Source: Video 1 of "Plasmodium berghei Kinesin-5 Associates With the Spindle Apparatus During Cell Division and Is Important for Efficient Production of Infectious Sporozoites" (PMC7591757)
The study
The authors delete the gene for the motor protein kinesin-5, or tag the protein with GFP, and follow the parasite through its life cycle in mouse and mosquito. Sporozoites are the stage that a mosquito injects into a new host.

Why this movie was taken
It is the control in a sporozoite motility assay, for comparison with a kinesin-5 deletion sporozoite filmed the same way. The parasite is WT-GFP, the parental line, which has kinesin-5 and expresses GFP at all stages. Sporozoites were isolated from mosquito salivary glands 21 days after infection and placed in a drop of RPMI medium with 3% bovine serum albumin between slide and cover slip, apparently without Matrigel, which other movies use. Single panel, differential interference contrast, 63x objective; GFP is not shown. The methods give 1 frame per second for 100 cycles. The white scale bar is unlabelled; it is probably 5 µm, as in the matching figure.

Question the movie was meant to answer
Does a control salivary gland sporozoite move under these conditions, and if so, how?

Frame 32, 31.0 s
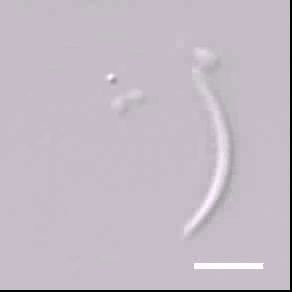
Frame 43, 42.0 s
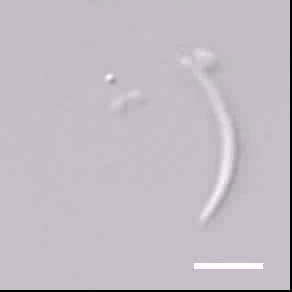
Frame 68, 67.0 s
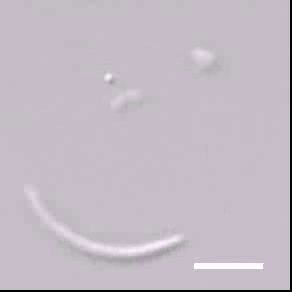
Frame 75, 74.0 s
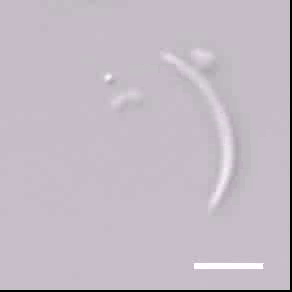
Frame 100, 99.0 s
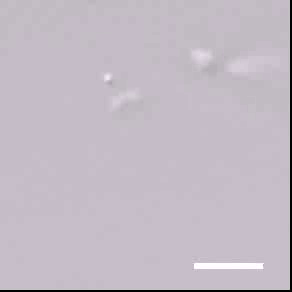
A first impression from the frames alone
The front leaves its usual circle before it reaches the particle where it lifts off. Seen: at 93 s the front is still about 3 µm short of the particle (if the bar is 5 µm), but it already runs nearly straight, about 0.8 µm outside its position at the same stage of the 50 s lap, where it was already curving inward. The kymograph also shows the 92-96 s pass displaced outward from the three passes before it and lasting longer. By 96 s the part beyond the particle is blurred while the particles stay sharp. Inference: the steering or grip of the front changed before contact, so the collision may result from a failing front adhesion rather than cause it. Known from other work: traction depends on adhesins secreted at the apical end, so a brief shortfall in secretion or engagement could do this. A chance outward shift of the circle, followed by a real collision, remains possible.

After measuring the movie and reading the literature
Malaria parasite's circle drifts, then hits debris
In one cell, a circling malaria sporozoite's path drifted over several laps until, on the ninth, the parasite ran into a speck of debris with its front still normally bent and in focus just before contact, and then tipped away from the glass.

What cannot be tested comes first: adhesion was not imaged, frames are a second apart, and there is one detachment in one cell. Cause and mechanism are inferred.

A control sporozoite circles for nine laps, about eleven seconds each, past a speck of debris. On the ninth it meets the speck and leaves the glass. The first reader proposed that the front straightened, left its circle and lost grip before contact.

The displaced path is real. After drift correction, the front at 93 s is about 0.8 µm outside the preceding lap, though only about 0.3-0.4 µm outside the 50 s lap. At the particle a second later it is outside 7 of 7 earlier laps (2-8) by 0.9-1.6 µm. At 93 s it is still 2.2 µm short of the particle.

The front is not straight: it turns 10.8 degrees per µm, against 8.8-11.1 in matched earlier frames. Its contrast at that moment is within the earlier range at 4 of 4 positions. The change is not confined to the approach either. The left edge of the loop had moved inward by 0.5, 0.6 and 0.8 µm in the last three laps, and the bottom had risen. Drift of the loop therefore preceded the encounter by more than twenty seconds.

Several measurements go against simple wandering. The last step at the top is the largest of 8. The mid-body centre shift of 1.35-1.63 µm exceeds every matched frame in laps 3-8. A second fit places the jump late, in frames 93-94. Front contrast at 91 s is slightly below 4 of 4 matched frames. A slip at 90-93 s thus remains possible. In Video 2, shifts above 1 µm occur without detachment.

The tip reaches the particle at 94 s, and the blurred ghost beyond it appears from 95 s. In 8 of 8 earlier laps contrast beyond the particle returns within two seconds; here it does not. Yet the tip clearly touched the particle in 2 laps and detachment followed in only 1, so contact alone is not sufficient. Video 3 leaves focus without visible debris.

I favour drift of the loop followed by a head-on encounter (about 60%). Earlier failure of front adhesion is not supported by the pixels, but not excluded.

The paper shows only the first lap, in Fig 1I, and does not mention the exit. The nearest known work is deflection of sporozoites by obstacles (PMC3116815); adhesion turnover is also published. What is left is a single example.

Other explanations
1. Front adhesion failed before contact, collision a consequence (first reader): about 15%. For: slightly low front contrast at 91 s; largest top step; late centre jump in one fit; Video 3. Against: normal front bend and contrast at 93 s; left edge already drifting for three laps; traction is reported weakest at the front (PMC12884444).
2. A whole-cell slip or rear-release event at 90-93 s set a new circle, followed by a real collision: about 20%. For: steps of 18, 47, 21 deg; shift larger than all matched frames in laps 3-8. Against: steps of 18-48 deg recur throughout; the drift began earlier.
3. Artefact (stage drift, compression, DIC angle): about 5% for the displacement, since the debris is still. DIC angle does explain part of the dimming at upper right in each lap: Video 2 dims at the same angle without debris.

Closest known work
Nearest: PMC3116815 (passages opened): sporozoites in pillar arrays are easily deviated from circular motion by obstacles; tlp(-) cells detach more often. Same: an obstacle ends circular gliding. Differs: 10 µm pillars, no lift-off from a debris speck described in the passages read. Left as new: one cell's lap-by-lap drift before the encounter.
PMC12583564 (passages opened): RICM of circular gliders; adhesion forms anteriorly, grows, and disassembles at the rear.
PMC12884444 (passages opened): traction largest at rear, weakest at front; speed peaks follow rupture.
PMC5438254 (passages opened): 'limping', straightening when detachment fails; no straightening here.
PMC8557484 (passages opened): stick-slip gliding, patch gliding, waving.

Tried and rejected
A first drift track used wrong coordinates and was replaced. Curvature from end circle-fits was too noisy and was replaced by heading profiles. Two circle-centre fits disagree on onset, so timing now rests on directly measured path edges. Dim fronts in every lap were tested as repeated lifting: they regain contrast within 1-2 s, and DIC angle and the thin tip explain part. In Video 2 only 7 three-frame runs were usable (maximum 1.27 µm), too few to judge sustained shifts.

